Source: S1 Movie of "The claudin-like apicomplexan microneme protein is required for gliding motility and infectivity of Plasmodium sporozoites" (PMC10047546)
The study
The authors use a rapamycin-inducible recombinase (DiCre) in the rodent malaria parasite Plasmodium berghei to delete the clamp gene, which encodes a protein of the micronemes (secretory organelles), and study sporozoites, the stage transmitted by mosquitoes.

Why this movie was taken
It compares the behaviour of two kinds of sporozoite from mosquito salivary glands, mixed 1:1 so that both are in the same medium. All express mCherry (red). Untreated clampcKO sporozoites keep clamp and also express GFP, so they look yellow (red plus green) in the merge; rapamycin-exposed ones have lost clamp and GFP together and look red only. Colours mark the parasite type, not activity. Single merged panel, widefield microscope, 20x objective, BSA-coated well, 3% BSA, 37°C; recording began after 10 min for activation. One frame per second for 3 min, clock in min:s at top left, played at 7 frames per second. No scale bar is printed.

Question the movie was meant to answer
How do sporozoites with and without clamp move, if at all, and do the two populations differ?

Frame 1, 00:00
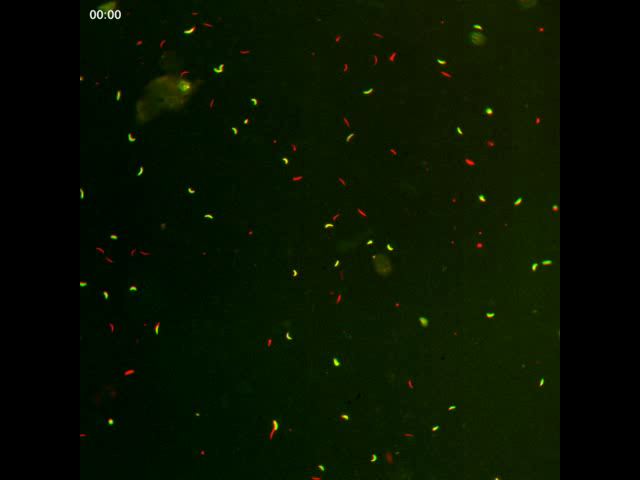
These are *Plasmodium berghei* salivary gland sporozoites, crescent-shaped cells that the mosquito injects into skin and that must glide through tissue to reach blood vessels and then the liver. Gliding needs no cilium or flagellum. From other work, albumin and warmth trigger signalling that makes micronemes at the apical tip release adhesins such as TRAP; actin and myosin A beneath the plasma membrane drive them rearward, pushing the cell forward, and proteolysis frees them (PMC3406075). On a flat substrate, the curved cell typically glides in circles. CLAMP is a microneme protein, so the test is whether its loss disrupts this cycle of secretion, adhesion and traction.

Both populations are present, interspersed and roughly equal in number: cells with GFP and mCherry retain clamp, while mCherry-only cells have lost it. Sharing one medium, they serve as controls for each other. Many GFP-positive cells look like compact, strongly bent crescents, whereas many mCherry-only cells look slimmer and straighter. The slimness is not biological: judged by mCherry alone, both types are equally wide, and a slightly offset GFP image thickens the merged outline. The straightness may reflect posture, since a crescent rolled onto its side looks straight. Point-like mCherry signals may be end-on cells or fragments, and the large hazy bodies are probably mosquito gland debris. After 10 minutes of activation gliding could already be under way, but one frame cannot show it.

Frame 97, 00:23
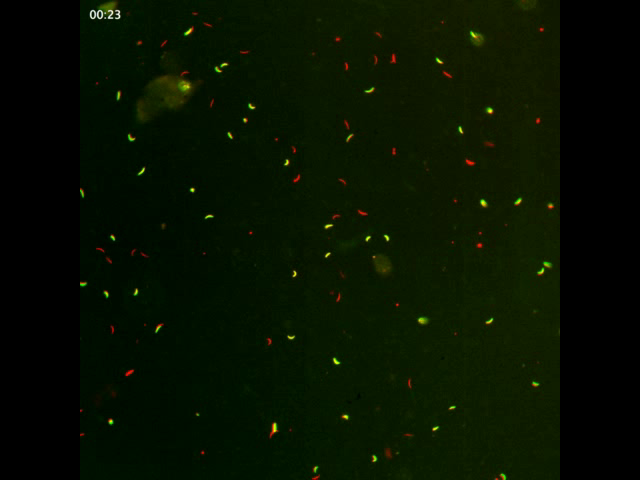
Sporozoites that keep CLAMP are gliding productively, and at very different paces. A GFP-positive cell low in the centre makes three counterclockwise loops in these 23 seconds, one near the left edge makes two, another left of centre nearly two, and cells in the upper right about one, so comparing only the end points would miss the journey. In all, 13 or so of about 50 GFP-positive cells travel, and a touching pair separates. With a body about 10 µm long (known from other work), the fastest cell moves at roughly 3 µm/s and the slower circlers at 1-2 µm/s, around the 2 µm/s average reported for normal sporozoites (PMC3406075). Such sustained travel suggests that adhesins form, transmit actomyosin force and release in a coordinated cycle. One GFP-positive cell in the lower right instead swings *clockwise* through about half a circle from about 00:11, so counterclockwise turning is the bias, not a rule.

mCherry-only cells, lacking CLAMP, mostly stay where they were. Several pivot, bend or tip, one from elongated to nearly round, supporting the idea that some compact signals are end-on cells, but none completes a loop. They probably have partial or unstable attachment, although passive rocking could look similar. Most GFP-positive cells also remain in place, so retaining CLAMP does not ensure gliding. Shared medium makes a general temperature or albumin failure unlikely.

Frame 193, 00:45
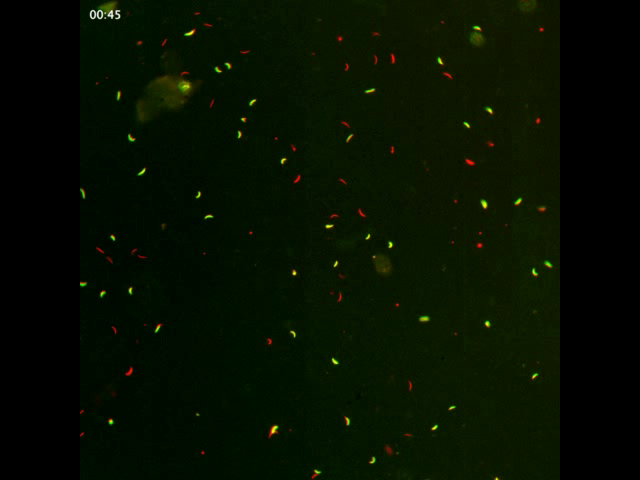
Sporozoites that keep CLAMP sustain their gliding, and one stops and starts again. A GFP-positive cell left of centre tips from a crescent to a compact spot at about 00:21, lies down again by about 00:33, then sets off along a counterclockwise curve. Probably a cell attached by one end has regained contact along its length, giving the motor adhesions to pull on. The lower-right cell that had been turning clockwise does the reverse, tipping up to a spot by about 00:33 and stopping. The fast cell low in the centre makes more than two counterclockwise laps, two others about one and a third, and one near the upper right completes a circle and returns almost to its start. This common handedness argues for self-propulsion by polarised, chiral cells, since drift would carry neighbours along together.

mCherry-only cells again make no loops. Several swing or flex about a nearly fixed position, and one changes from nearly straight to bent, so a passive tether or incomplete attachment remains plausible. Their stillness beside circling cells fits a lack of productive traction, but cannot separate failed adhesin secretion from failed adhesion turnover. Many GFP-positive cells also stay put, so the difference lies in how many cells glide.

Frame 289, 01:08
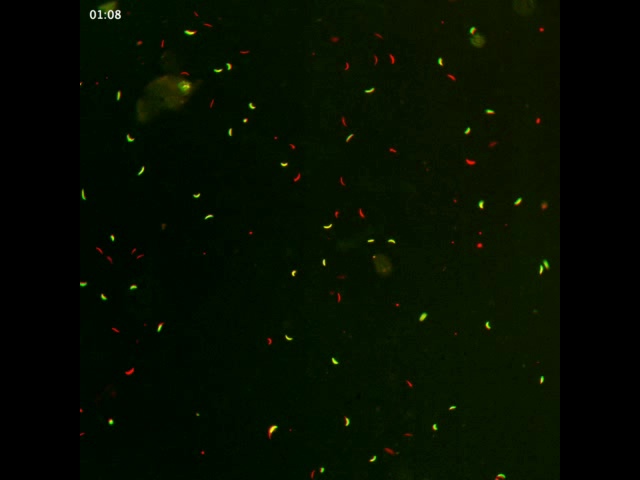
Sporozoites that keep CLAMP go on gliding, with front adhesions evidently renewed lap after lap. One GFP-positive cell near the upper right completes a tight counterclockwise circle and finishes where it began; the fast one low in the centre makes about one and a half laps, slower than before, while others cover about half to most of one. Where a GFP-positive and an mCherry-only cell touched at the bottom, the GFP-positive cell moves off and its neighbour stays.

Handedness can reverse. A GFP-positive cell beside the gland debris, which had circled counterclockwise before about 00:30 and then sat still, sets off *clockwise* at about 00:52. Another in the right half turns clockwise by about half a circle from 00:53. Probably each lies on the opposite face to its counterclockwise neighbours, and the first rolled over during its stall. A third GFP-positive cell stops at about 00:50 while still lying flat as a sharp crescent, so flat posture does not guarantee travel even with CLAMP.

mCherry-only cells still reorient without completing a loop. One in the lower centre changes from a hazy blob to a clear elongated cell, probably by tipping into the focal plane, yet does not glide off; another swings from upright to nearly horizontal. Contact with the substrate is not visible here, and Brownian rocking on a partial attachment could explain these swings.

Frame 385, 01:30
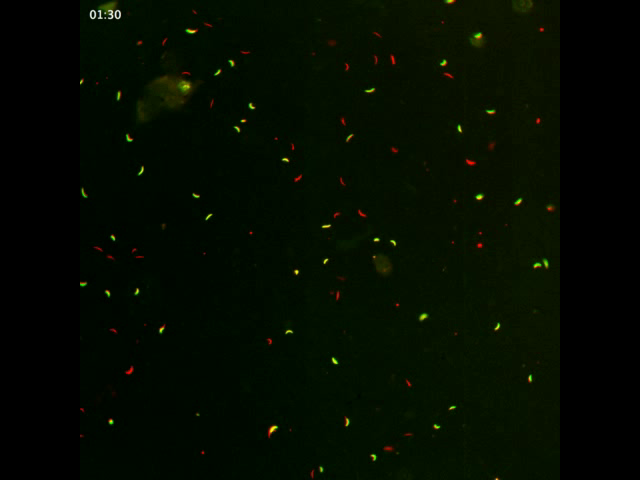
Sporozoites that keep CLAMP are still turning motor force into travel. A GFP-positive cell near the centre completes almost a full counterclockwise circle in about 22 s, the fast one low in the centre makes two and a half, while several near the edges complete roughly half of wider ones. The cell beside the gland debris continues *clockwise* for slightly more than one lap. Opposite turns in the same medium argue even better against drift. In the lower right, the cell that had turned clockwise before tipping up now lies flat again and sets off counterclockwise at about 01:10. Two cells have thus reversed their sense of turning across a pause, which fits a chiral cell re-attaching by its other face, though the faces themselves cannot be told apart here.

Another GFP-positive cell in the right half rises to an end-on spot by about 01:15, then lies down again by 01:23 with little displacement. It probably kept one end attached while the rest of its contact failed and re-formed, so adhesion can falter even with CLAMP.

mCherry-only cells still swing through limited angles within about a body length, with no completed loop. A minute and a half in, this looks like a persistent lack of productive gliding rather than a late start, although its molecular cause remains unresolved.

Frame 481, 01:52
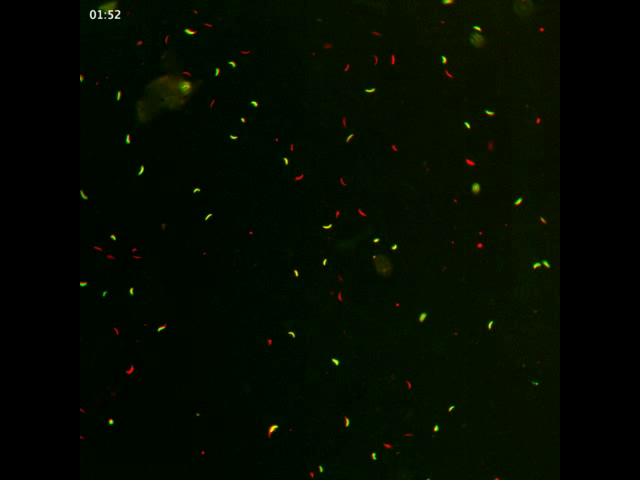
Sporozoites that keep CLAMP still glide, but two gliders stop for good and probably die. A lower-right GFP-positive cell, circling since the start, halts at about 01:38; its mCherry falls by half by about 01:42 and its GFP image shrinks and dims. A tight circler near the left edge halts at about 01:44 and loses most mCherry within ten seconds, GFP lagging. Neighbours keep their signal, so bleaching or refocusing does not explain it. The likeliest cause is a ruptured plasma membrane leaking the cell contents, perhaps from light damage.

Other losses of traction look different. The neighbour beside the gland debris turns compact by about 01:38 and stays put with its fluorescence intact, probably held by one end. Another GFP-positive cell in the right half becomes a round spot by 01:38 and turns hazy and larger by 01:49, so most of its body has probably lifted from the substrate. Conversely, a cell that had stalled while lying flat starts again at about 01:34, and one near the centre laps a tight counterclockwise circle in these 22 s.

mCherry-only cells remain confined to pivoting and tipping, apart from a hazy one that drifts; one near the centre swings from horizontal to upright without travelling. Near the right edge, a cell with strong mCherry and weak but real GFP shifts over a body length along an arc; it probably keeps CLAMP.

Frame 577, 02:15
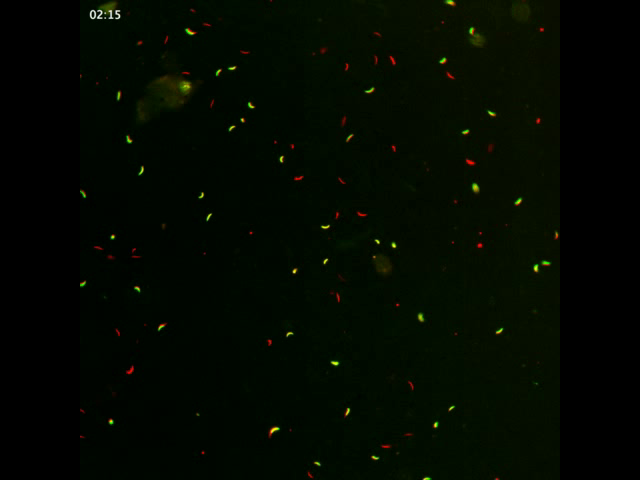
Sporozoites that keep CLAMP are still cycling through adhesion, traction and release. The GFP-positive cell near the centre laps another counterclockwise circle in about 23 s, much like its earlier pace, the fast one low in the centre makes about two laps, and one in the upper right nearly completes a circle. Others cover roughly half to two-thirds of theirs. A steady lap time on so small a path suggests that adhesion and release stay balanced: sporozoites that cannot cleave TRAP normally move slowly and often stick (PMC3406075). Traction is not regained by all: the compact cell beside the gland debris and the hazy one in the right half remain in place.

The two former gliders that lost mCherry now lose their remaining GFP and leave faint, shrunken remnants by about 02:15, supporting loss of cell contents rather than a pause.

The weakly GFP-positive cell near the right edge continues along its arc for more than a body length, so it is not an exception to the lack of gliding without CLAMP.

mCherry-only cells again bend or swing where they are. One out-of-focus cell shifts slowly by about half a body length, more consistent with passive drift than gliding.

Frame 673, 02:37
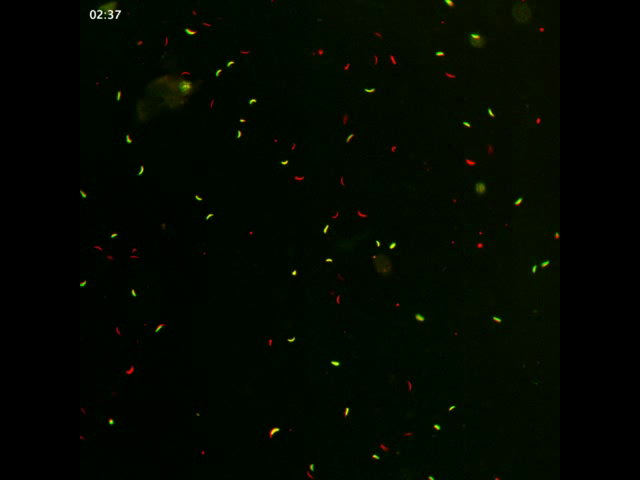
Sporozoites that keep CLAMP are still gliding, at clearly different rates in one shared medium. A GFP-positive cell low in the centre makes about one and a half counterclockwise laps in these 22 s, a second left of centre makes a little over one, and the central cell about one. Others cover roughly half of wider paths. Pace is therefore probably set within each cell, by how fast its adhesions form and release.

Attachment itself still falters. In the right half, the hazy GFP-positive cell sharpens briefly at about 02:22, becomes a round spot, then swells into a dim halo by 02:34, so it probably tips up and rises out of focus. The two GFP-positive cells beside the gland debris switch between end-on and flat without travelling.

mCherry-only cells bend, swing or, in one case, curl into a hook, but none laps. Their flexing could be active or Brownian; either way, it yields no sustained travel.

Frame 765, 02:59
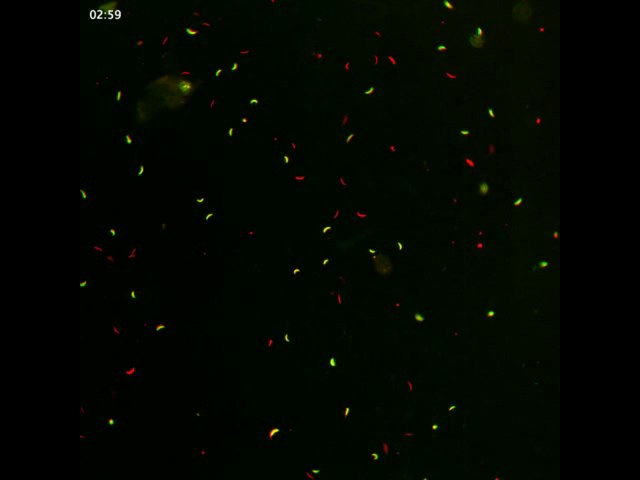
Sporozoites that keep CLAMP can lose traction and regain it. Of the two GFP-positive cells stalled beside the gland debris, one lies down as a crescent by about 02:45, then glides for roughly half a circle, now counterclockwise again after its clockwise spell; the other shifts about a body length. Their stall was therefore reversible, so the motor had not failed for good, and restored contact may be what released it. The opposite happens in the lower right, where a gliding GFP-positive cell tips up to a round spot by 02:48 and stays put. Others keep circling counterclockwise: the fast cell low in the centre closes a lap in about 13 s, and a central one in about 19 s.

One stop is not a pause. In a GFP-positive pair near the right edge, one member loses half its mCherry by about 02:38 and its GFP fades to the end while its partner stays bright: the third cell that probably loses its contents.

mCherry-only cells swing and flex to the end; the hooked one becomes compact, then extends again, and none completes a loop. Over three minutes, then, only CLAMP-retaining cells show sustained gliding, though not all do. Loss of CLAMP goes with loss of productive gliding; whether through failed adhesin secretion, attachment or adhesion turnover, motion alone cannot say.

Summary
*Plasmodium berghei* sporozoites glide by coupling an internal actin–myosin motor to adhesins secreted from micronemes. From other work, the motor drives these adhesins rearward, and their release lets the cell advance (PMC3406075). Many CLAMP-retaining, GFP-positive cells are already gliding when recording starts, the fastest at three counterclockwise loops by 00:23. About 20 of some 50 travel at some time, roughly 12 to 16 in any 22 s. Laps take from 7–8 s to about 40 s, and the fastest cell slows to about 13–15 s per lap in some later intervals. Such repeated laps imply that adhesion, traction and release are continually renewed.

Traction is not constant. Cells tip up and stop, then lie down and restart, as one does at about 00:33 and another, beside the gland debris, stalls at about 01:38 and restarts at about 02:45. Three GFP-positive cells that had been moving stop and lose first mCherry, then GFP (from about 01:40, 01:46 and 02:35). They probably rupture and die. No mCherry-only cell was seen to do this.

The mCherry-only cells, lacking CLAMP, swing, bend and tip from start to finish but complete no loops. One goes out of focus and drifts about two body lengths. Their movements could be active flexing or Brownian motion on partial attachments.

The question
The populations differ clearly. Many sporozoites with CLAMP glide in repeated, mostly counterclockwise circles, although more than half stay put. I saw no sustained gliding in about 50 mCherry-only objects, some 33 of them clearly elongated cells. The intervals 00:00–00:23, 01:08–01:30 and 02:37–02:59 show this best. Widely spaced stills hide it, because a circling cell may return to its start.

The movie answers the question clearly for behaviour in this field. Shared medium argues against a general albumin or temperature failure. It does not show whether secretion, attachment or adhesion turnover fails, and rapamycin exposure itself is not separately controlled here. In *Toxoplasma*, CLAMP loss leaves adhesion and microneme secretion intact but affects rhoptry discharge (PMC10690463), so a general secretion failure should not be assumed.

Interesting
1. Handedness can reverse in one cell. Most gliders turn counterclockwise, the bias known from other work (PMC12884444). A cell beside the debris circles counterclockwise, pauses, circles clockwise (00:52–01:31), pauses, and turns counterclockwise again (02:45). Another goes from clockwise (00:11–00:24) to counterclockwise (from 01:10) across an end-on pause. I am confident of the reversals, less so that the cells re-attached by the other face. High-resolution 3D imaging of orientation could test it.

2. Gliders often stall when end-on and restart after lying flat, which suggests that contact along the body limits travel. But one GFP-positive cell stalls from about 00:50 to 01:34 while lying flat, so contact is not the only limit. I am moderately sure; interference reflection or TIRF microscopy could map contacts during stalls.

3. The straightness of mCherry-only cells may follow from not gliding. In mCherry alone, widths match, and gliding GFP-positive cells are more curved than mCherry-only cells; but non-gliding GFP-positive cells are also straighter than gliders and not clearly different from mCherry-only ones. A crescent that lies flat shows its full curve, so posture may explain it. I am moderately sure; 3D imaging of shape, with motor-inhibited cells and rapamycin-treated parasites retaining clamp as controls, could test it.

